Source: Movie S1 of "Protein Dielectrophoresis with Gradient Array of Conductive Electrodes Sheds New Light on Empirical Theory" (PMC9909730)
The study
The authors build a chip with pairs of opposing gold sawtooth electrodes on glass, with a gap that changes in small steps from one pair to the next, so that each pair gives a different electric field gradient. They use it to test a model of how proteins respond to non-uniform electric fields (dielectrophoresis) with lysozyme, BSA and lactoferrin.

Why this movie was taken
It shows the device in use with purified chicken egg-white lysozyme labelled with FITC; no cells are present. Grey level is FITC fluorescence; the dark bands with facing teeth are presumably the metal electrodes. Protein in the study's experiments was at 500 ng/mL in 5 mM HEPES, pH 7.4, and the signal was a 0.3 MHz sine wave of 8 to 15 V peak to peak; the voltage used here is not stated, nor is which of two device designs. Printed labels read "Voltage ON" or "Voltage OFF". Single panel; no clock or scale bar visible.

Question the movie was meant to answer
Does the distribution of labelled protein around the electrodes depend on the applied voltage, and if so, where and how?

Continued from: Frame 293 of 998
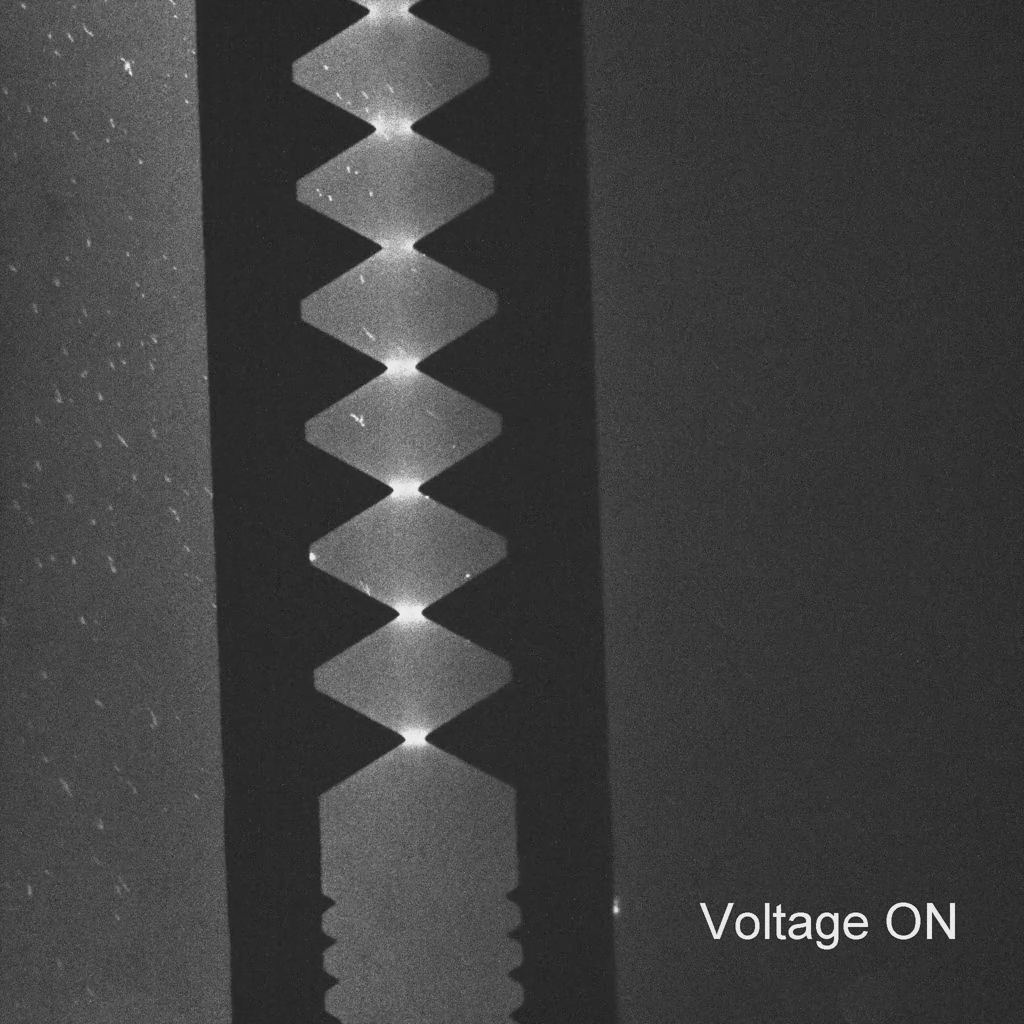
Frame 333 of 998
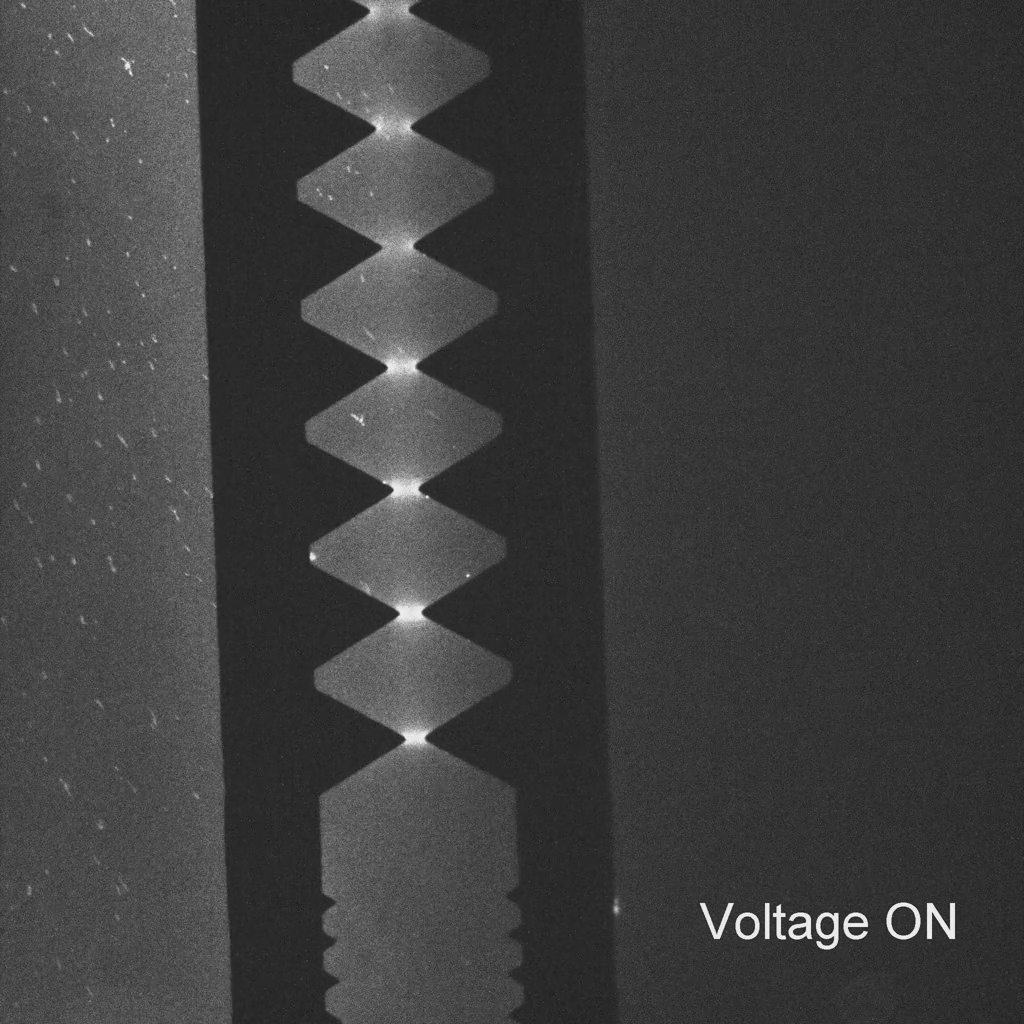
Lysozyme probably holds its enrichment at the tips throughout, and the sudden dimming at the end is optical. FITC signal in the gaps and along the midline drifts down only slightly until about frame 330, then falls abruptly. The wide gaps and the tooth-free stretch lose almost the same fraction, about a fifth, within a few frames, while one outer flank brightens. Protein escaping from the tips would instead dim the tips and leave the tooth-free stretch unchanged. The tight gaps seem to fade less mainly because their cores were saturated. The label still reads "Voltage ON", so no release is expected.

A small bright particle, probably an aggregate, settles at about frame 320 beside a tooth tip, opposite the one that arrived earlier at the same gap. Dielectrophoretic force grows with particle volume, so capture there is plausible, but two particles could equally have stuck by chance. The recess and outer-edge particles stay put, consistent with adhesion.

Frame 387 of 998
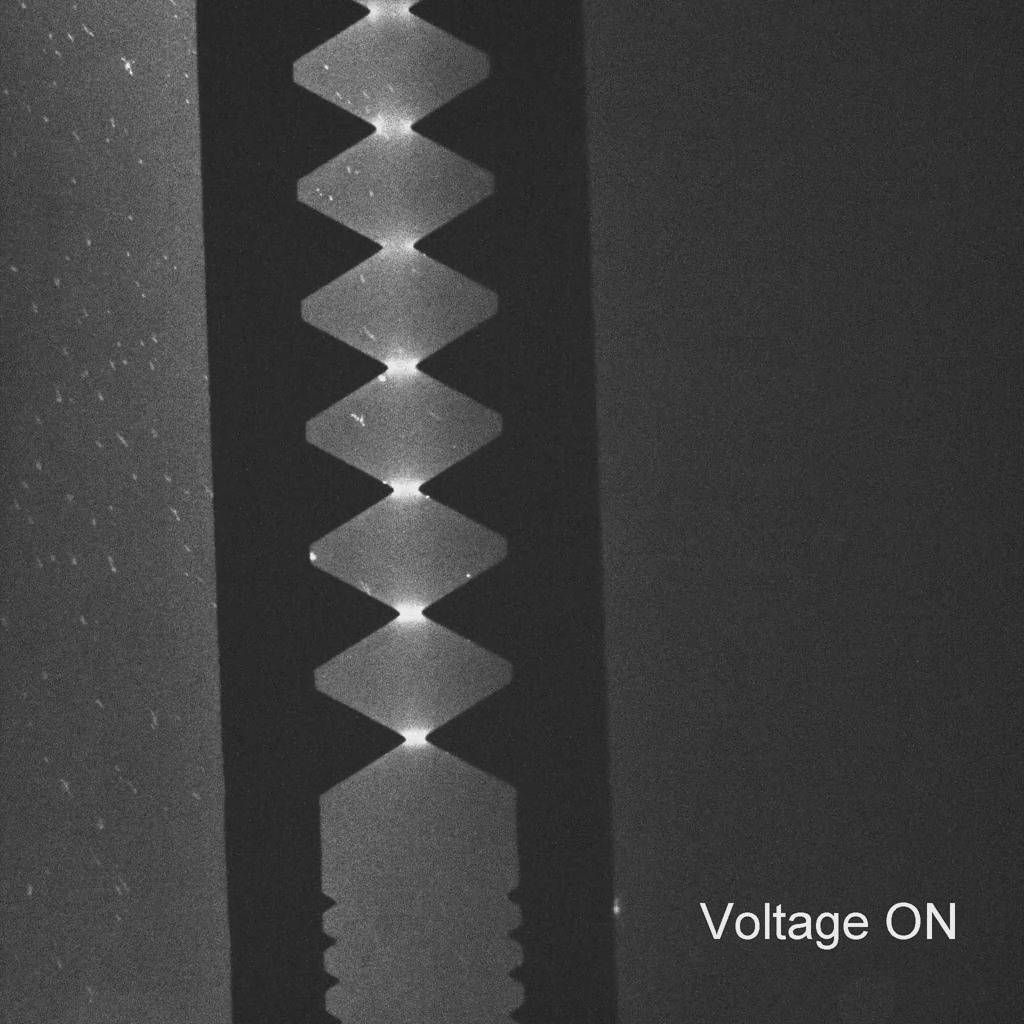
Lysozyme probably stays concentrated at the tips while detection fluctuates. FITC signal in the wide gaps and midline haze partly recovers early in the interval, then dips repeatedly and strongly until about frame 375. Each dip is matched by the tooth-free stretch and comes with a brighter outer flank. Protein cannot leave and return in step with fluid far from the tips, so the late drop in the last note and these dips are optical rather than release. The tight gaps keep intense cores, though saturation hides slow gain there.

A new compact bright particle, probably a protein aggregate, appears at about frame 373 beside a tooth tip at one of the middle gaps, and stays there. The next, tighter gap already had a particle on each side, so a third arrival makes capture by positive dielectrophoresis somewhat more plausible: the force grows with particle volume while thermal motion matters less. Its approach was not seen, however, and local flow followed by adhesion could leave it in the same place. The recess and outer-edge particles do not move toward the tips, consistent with firm attachment.

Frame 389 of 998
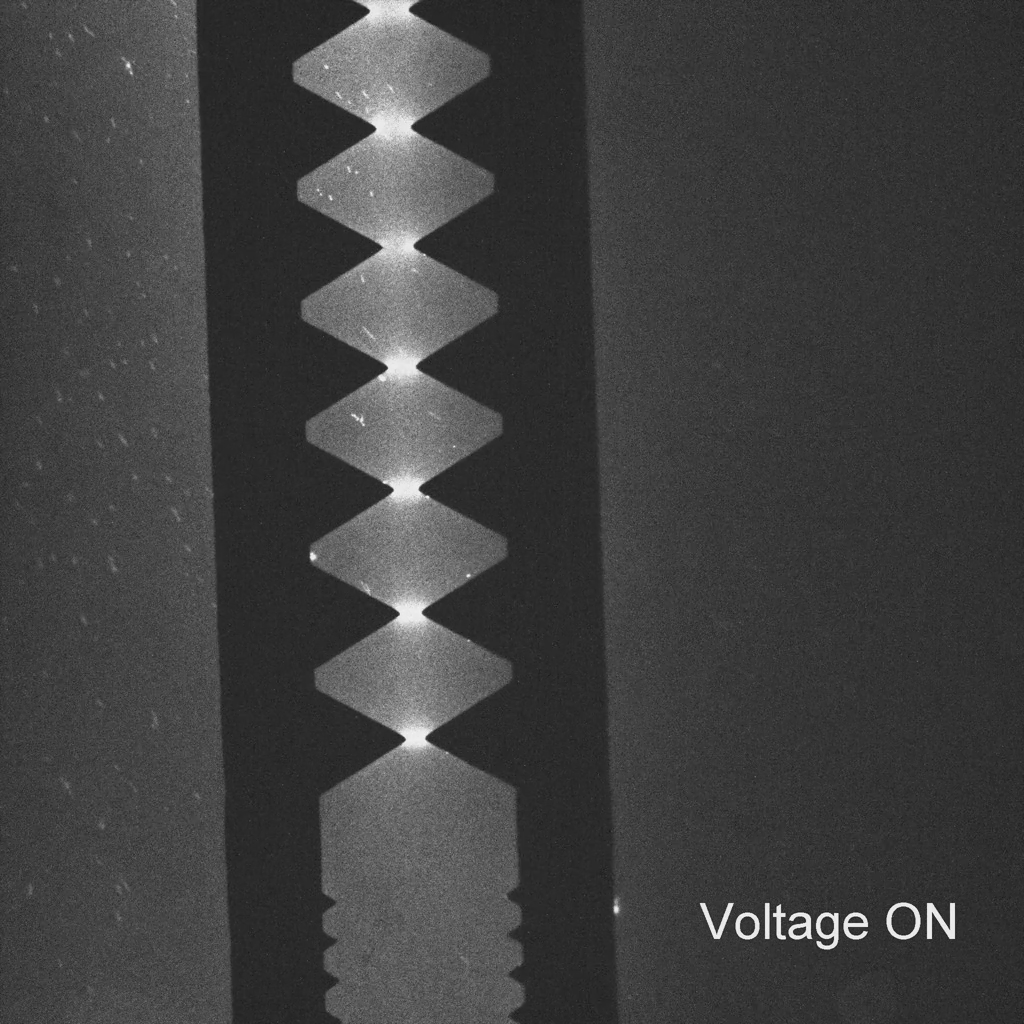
Lysozyme's distribution around the tips probably has not changed. FITC signal jumps within about one frame by roughly a quarter in the wide gaps, and by about the same in the broad tooth-free stretch. The earlier accumulation took tens of frames and was confined to the tips, so this cannot be new protein arriving. The outer flank dims and its adsorbed aggregates fade at the same moment, while the far flank brightens. This is the optical switch seen before, and it supports the last notes' reading of the dips as losses of detection rather than release.

The change increases steadily from one side of the chip to the other, through the recesses, the midline and the tooth-free stretch alike. A tilted focal plane or a moving illumination band would do this; a change in force at the tips would not. The tight gaps barely change because they are already saturated. The particles beside the middle tips, at the recess and on the outer edge all stay put, so none shows a change in force or flow.

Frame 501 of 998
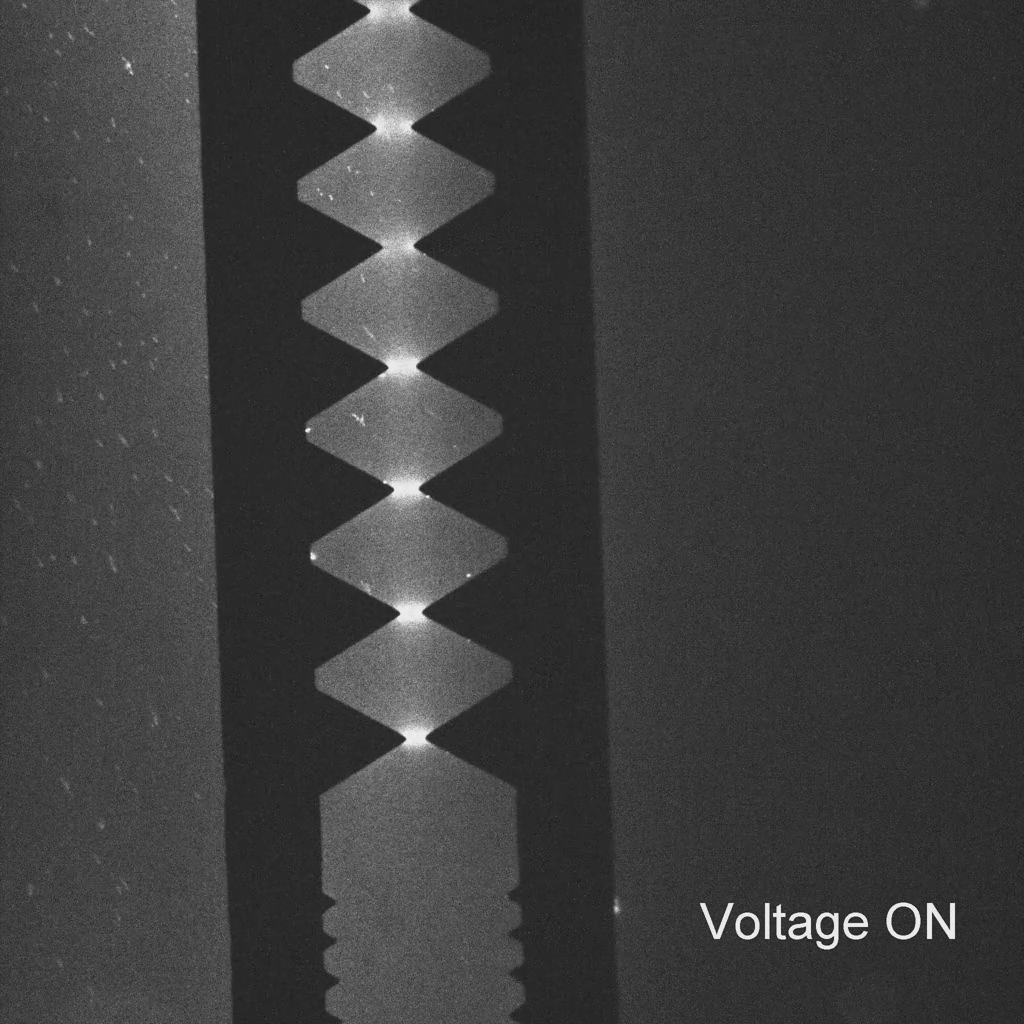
Lysozyme has settled close to a balance between inward pull and escape. The unsaturated wide gaps and midline haze keep nearly constant FITC signal, with small gains in the widest gaps until about frame 485, while the tooth-free stretch slowly fades. The dimming at the end comes with a brighter outer flank and includes the tooth-free stretch, so it is probably optical. The tight gaps remain saturated, which hides slow gain.

A compact bright particle, probably an aggregate, appears at about frame 463 at another recess, one space above the first, and stays there. Two particles at weak-field recesses make negative dielectrophoresis or trapping in slow-flow corners somewhat more plausible, and standard theory does predict a negative response for aggregated protein (PMC8876334). Both sit on the same electrode, which a symmetric field would not favour, so chance adhesion remains possible. Meanwhile the round particle beside the middle tip abruptly becomes a thin bright patch along the metal edge between frames 431 and 441, and remains there. It has probably settled onto the electrode, partly over the opaque metal, rather than detached. Aggregates thus rest at both tips and recesses and need not respond like dissolved lysozyme.

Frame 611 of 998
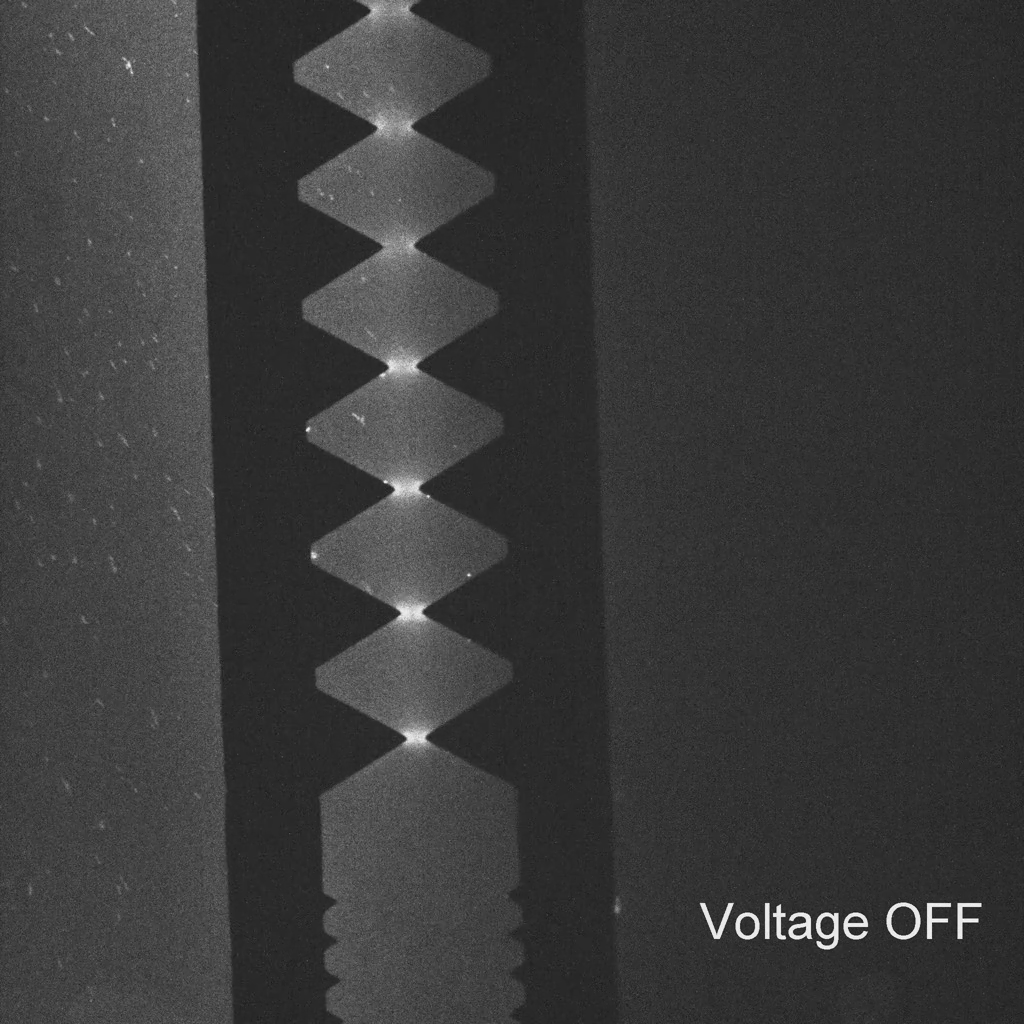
Lysozyme shows no release that can be separated from optical change, although the label turns to "Voltage OFF" at frame 601. FITC signal in the wide gaps and midline haze already sags over the preceding frames, from about frame 570, together with the tooth-free stretch, so this is probably general fading and drift of the optical state. Nothing abrupt happens as the label changes. A sharper fall follows between frames 605 and 611, but the tooth-free stretch loses about a quarter of its signal too, about as much as the wide gaps. Protein escaping from the tips would leave that stretch unchanged or brighten nearby fluid.

Without an inward pull, freely diffusing lysozyme should start to disperse, so the lack of a selective loss at the tips means either that dispersal is slow or that some protein is held on metal or glass. The tight gaps keep bright cores, partly because saturation hides the first losses there.

The particles at the recesses and beside the middle tips stay put, so adhesion probably holds them now, whatever first brought them there.

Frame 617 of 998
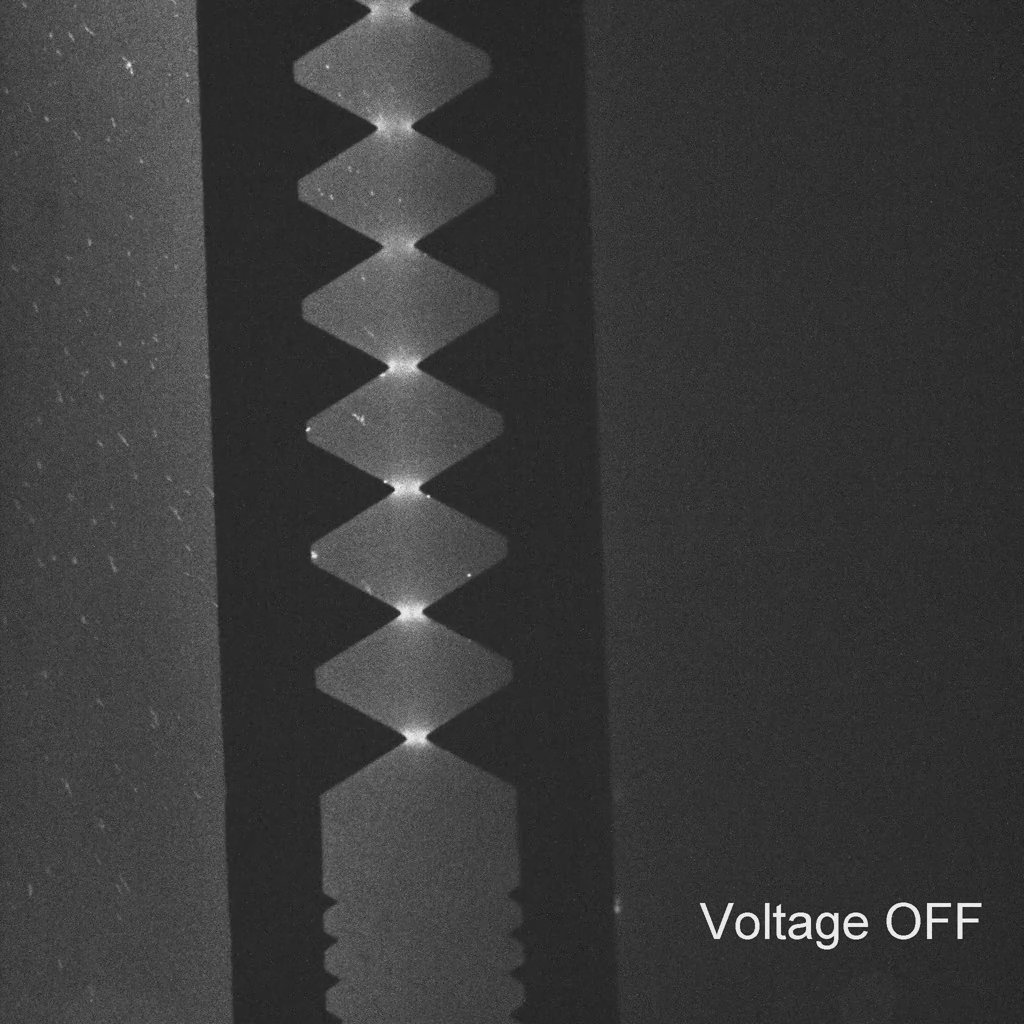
Lysozyme shows no escape from the tips over these six frames, although the field that could pull it inward is labelled off. FITC signal in the gaps, along the midline and in the tooth-free stretch stays level within a few percent, and the outer flank is steady as well, so this is one of the few stretches in which optical change is not confusing the picture. The tight gaps keep their bright cores.

The original accumulation took tens of frames, so diffusive dispersal over a similar time would barely register here. Protein stuck to metal or glass would look the same, and only a longer field-off period can separate the two.

The particles at the recesses and middle tips stay put, still consistent with adhesion.

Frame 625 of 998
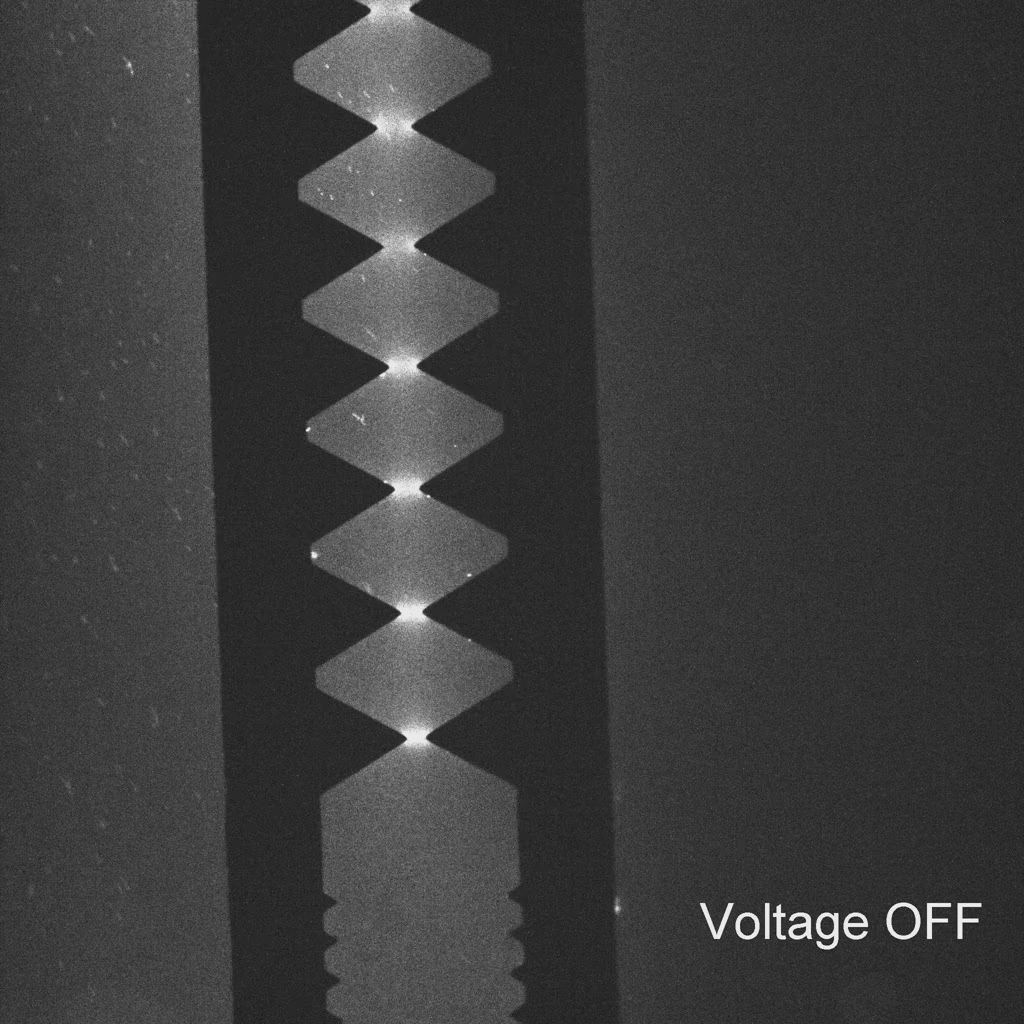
Much of the lysozyme is still concentrated at the tips although the field is labelled off. FITC signal in the gaps and along the midline drops by about a fifth at frame 619, then jumps back to a higher level within a few frames. With no inward pull, protein is unlikely to leave and return so fast. The recesses and the broad tooth-free stretch dim and brighten by similar fractions, and the outer flank does the opposite, with its adsorbed aggregates fading as the gaps recover. This is therefore the familiar optical switch, and the recovery shows that the low signal just before it was not lost protein.

The enrichment still follows the pattern built up under the field, with intense cores in the tight gaps and softer glow in the wide ones. The haze between successive tips cannot be a coating on the metal alone, so some protein is probably still dispersing in solution or stuck to the glass. A continued decline, compared in matching optical states, would favour diffusion. The particles at the recesses and middle tips stay put.

